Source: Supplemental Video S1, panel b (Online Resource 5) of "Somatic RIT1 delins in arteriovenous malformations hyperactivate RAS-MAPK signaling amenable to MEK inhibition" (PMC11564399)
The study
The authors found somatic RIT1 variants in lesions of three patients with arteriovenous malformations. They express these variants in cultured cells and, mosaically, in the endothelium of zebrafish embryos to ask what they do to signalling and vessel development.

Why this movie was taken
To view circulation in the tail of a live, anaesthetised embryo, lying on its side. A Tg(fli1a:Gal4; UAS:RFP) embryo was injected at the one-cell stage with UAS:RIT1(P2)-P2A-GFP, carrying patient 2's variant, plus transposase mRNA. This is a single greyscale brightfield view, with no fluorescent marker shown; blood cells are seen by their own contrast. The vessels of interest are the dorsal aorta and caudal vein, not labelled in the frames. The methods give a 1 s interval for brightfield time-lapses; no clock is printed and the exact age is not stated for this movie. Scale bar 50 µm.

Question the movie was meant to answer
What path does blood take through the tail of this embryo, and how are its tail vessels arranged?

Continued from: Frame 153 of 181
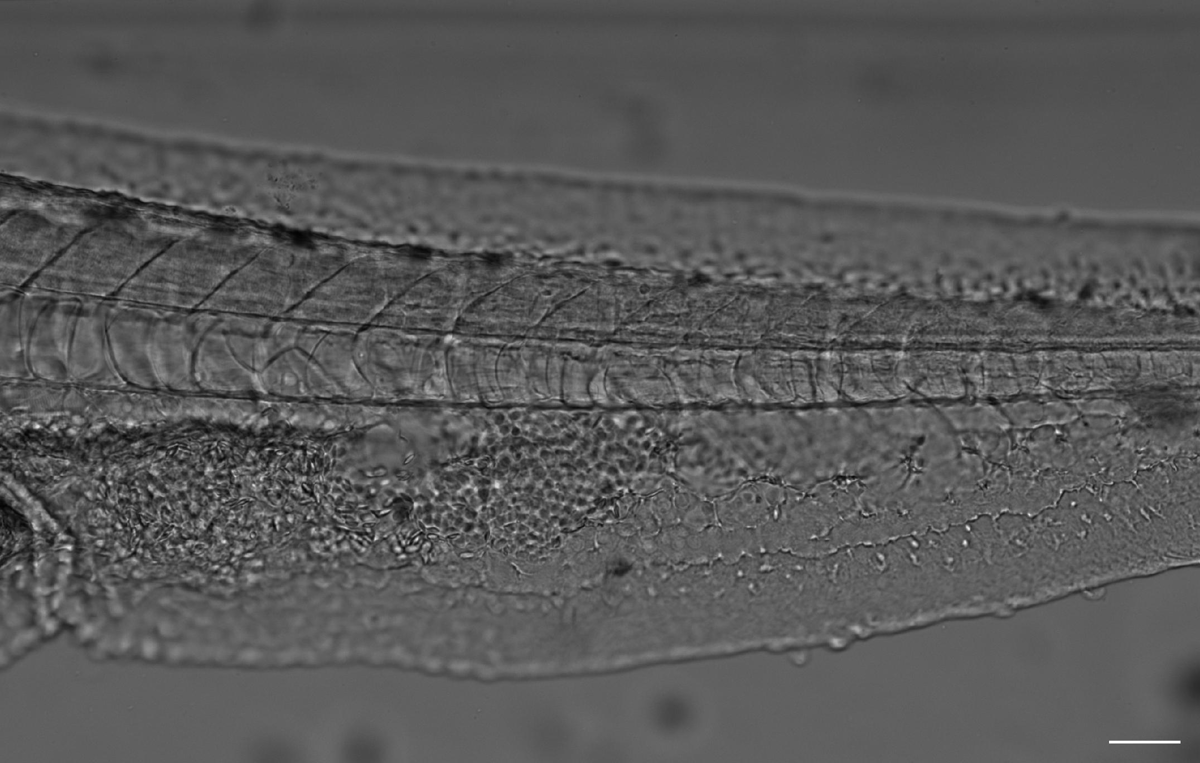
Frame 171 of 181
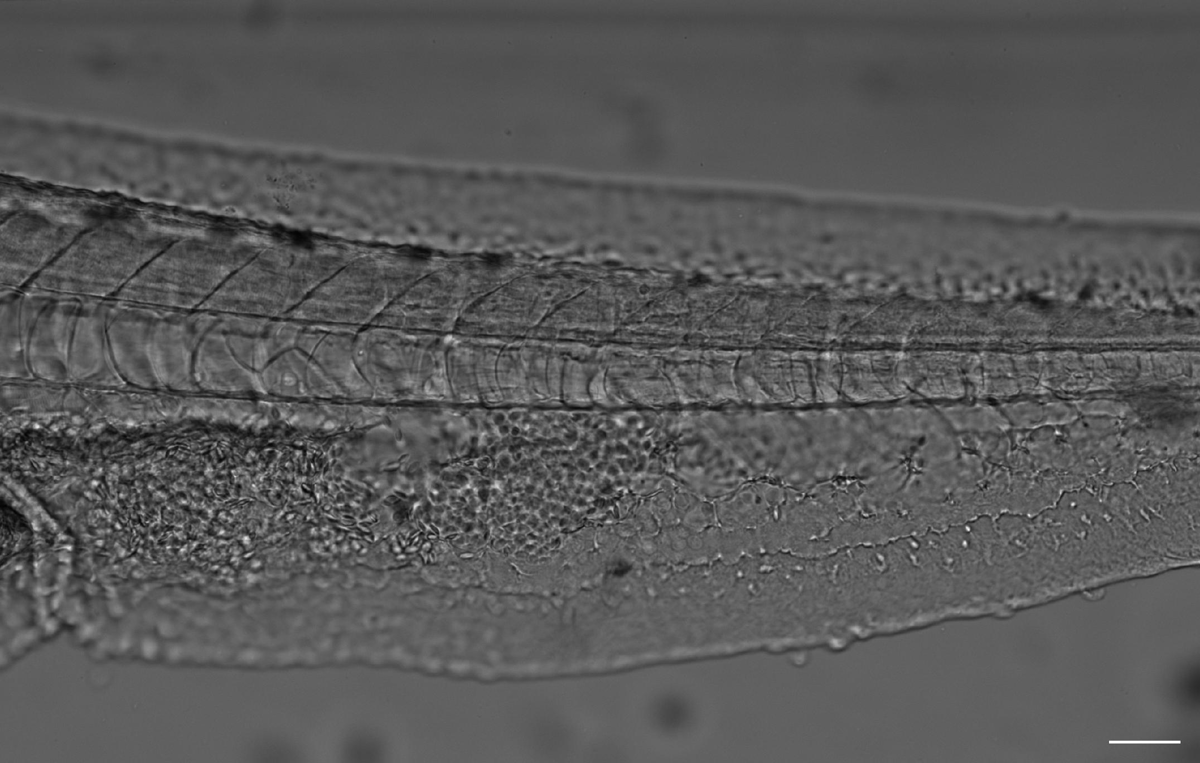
Erythrocytes are still trickling from the aorta through the opening and turning ventrally. One or two cells in the bend give way to a burst of about six, strung from the strand's tip to the depths of the pocket, before numbers fall again. Distinct cells appear in the band headward of the tip, so the aorta is still supplying the bend. Some emerging cells show broad oval outlines and others thin edges, fitting flattened erythrocytes tumbling as they leave the aorta.

Two stray erythrocytes at the mouth of the intersegmental vessel just tailward of the opening enter it one after the other and climb dorsally at about 10 µm per frame. The vessel is therefore still open and drains upward, but almost no cells reach it.

Headward of the bend, the ventral channel keeps carrying crowded cells toward the trunk, with no obvious slackening, while the cells dorsal to it stay packed and still. Venous outflow and pooled blood thus lie side by side. The curved line below the strand's tip remains fixed, the dark knot and tailward pool hold their places, and no stream runs toward the tail tip.

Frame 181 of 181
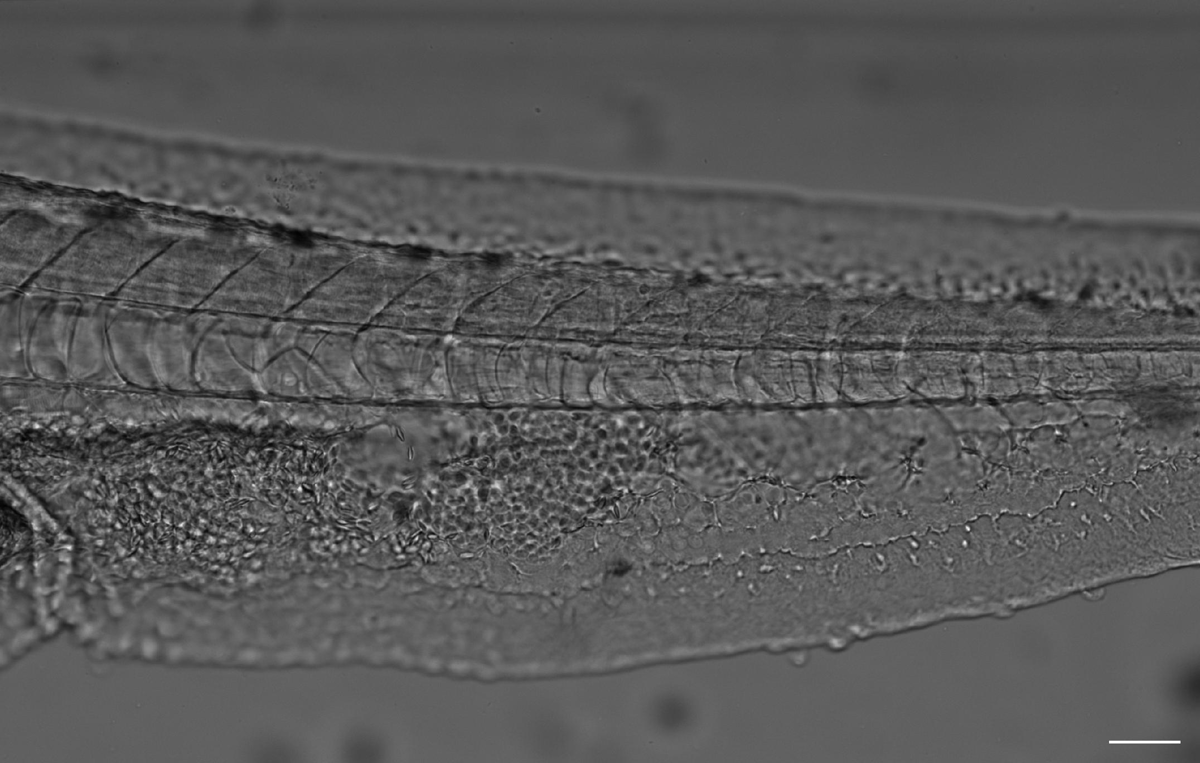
Erythrocytes are still leaving the aorta in ones and twos and turning ventrally at the opening. One or two hang off the strand's tip, then a few lie near the tip and farther down. The upper pocket next clears while a pair of cells moves step by step ventrally along its tailward side, and now a short chain curves down from the tip again. The same cells can be followed through part of this sequence, showing delivery, bend and drainage directly.

Headward of the bend, cells in the ventral channel are still carried toward the trunk, while those dorsal to it stay packed. The dark knot and tailward pool hold their places. The intersegmental vessels tailward of the opening carry no stream, the one headward of it still does, and nothing passes toward the tail tip.

Taken together, the movie shows a short artery-to-vein loop through a broad, poorly partitioned compartment, bypassing the distal tail, while the dorsal side routes beyond the opening were lost as the movie ran. Hidden connections and distal plasma flow remain unresolved, and this embryo alone cannot tie the arrangement to RIT1.

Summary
The heart normally drives blood down the dorsal aorta, and the caudal vein returns it. Here erythrocytes leave the aorta through an opening beneath the notochord, turn ventrally and return headward in a venous channel, within a crowded compartment roughly 100 µm deep. Times assume the stated 1 s interval.

From the first frames, cells moved in the aortic band, the bend and the ventral channel headward of it. They also passed through two intersegmental vessels about 45 and 150 µm tailward of the opening. The far vessel lost its stream at about 41 s, and its last cells crept dorsally until about 90 s. At about 69 s an intersegmental vessel some 90 µm headward of the opening began to carry cells. Rounder, packed profiles replaced slender ones beside a fixed dark knot by about 85 s. From about 96 s the tailward side of the bend stilled and the bend itself became sparser. The nearer tailward vessel took its last steady cell at about 110 s, with two stragglers from about 155 s.

The tailward pool rocked with each pulse, about every second frame, and eventually hardly rearranged. The ventral return channel kept moving headward to the end, while the cells dorsal to it stayed packed.

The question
The movie answers most of this. Blood enters from the aorta, passes through one opening, bends ventrally and returns headward, bypassing the distal tail. Individual cells can be followed around the bend in frames 102 to 107 and 146 to 150, and texture in the return channel drifts headward throughout. Some blood also left dorsally through intersegmental vessels, as the single cells climbing in frames 155 to 172 show. No erythrocyte stream ran beyond the packed pool toward the tail tip.

In the uninjected control movie, blood runs in an aorta and a separate caudal vein along the whole visible tail, joined by a fine plexus, with many perfused intersegmental vessels. That contrast fits an aberrant shunt here, but without the GFP signal or more embryos it cannot be attributed to RIT1. Distal plasma flow and connections out of focus remain possible. The two-frame pulse would be a very slow heartbeat at 1 s per frame, so slowed beating, strobe sampling or a shorter true interval cannot be separated.

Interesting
1. Outlets beyond the opening were lost one after another while one upstream opened. Packed cells may have choked the distal vessels and raised upstream pressure, or a weakening heart may have shifted the balance. The order is clear, the cause is not. Erythrocytes in the aorta did not become fewer, which argues against simple depletion of circulating cells. Test: film heart and tail at over 100 frames per second with gata1:DsRed erythrocytes, varying anaesthetic dose.

2. A dark knot stayed at the bend while its neighbours moved. It could be a small clot, adherent cells or a tissue post. Its persistence is clear; its identity is not. Test: image thrombocytes (cd41:GFP), fibrin and endothelium there, and see whether an anticoagulant dissolves it.

3. The strand under the aorta continues as a faint, fixed curved line around the headward part of the clear pocket, which no erythrocyte was seen to enter. This is probably a wall around tissue or a separate space, so blood turns around a pillar rather than past an eddy. Confidence is moderate. Test: confocal imaging of the RFP endothelium alongside GFP, with injected dextran tracing plasma through the opening, the pocket and the distal tail.

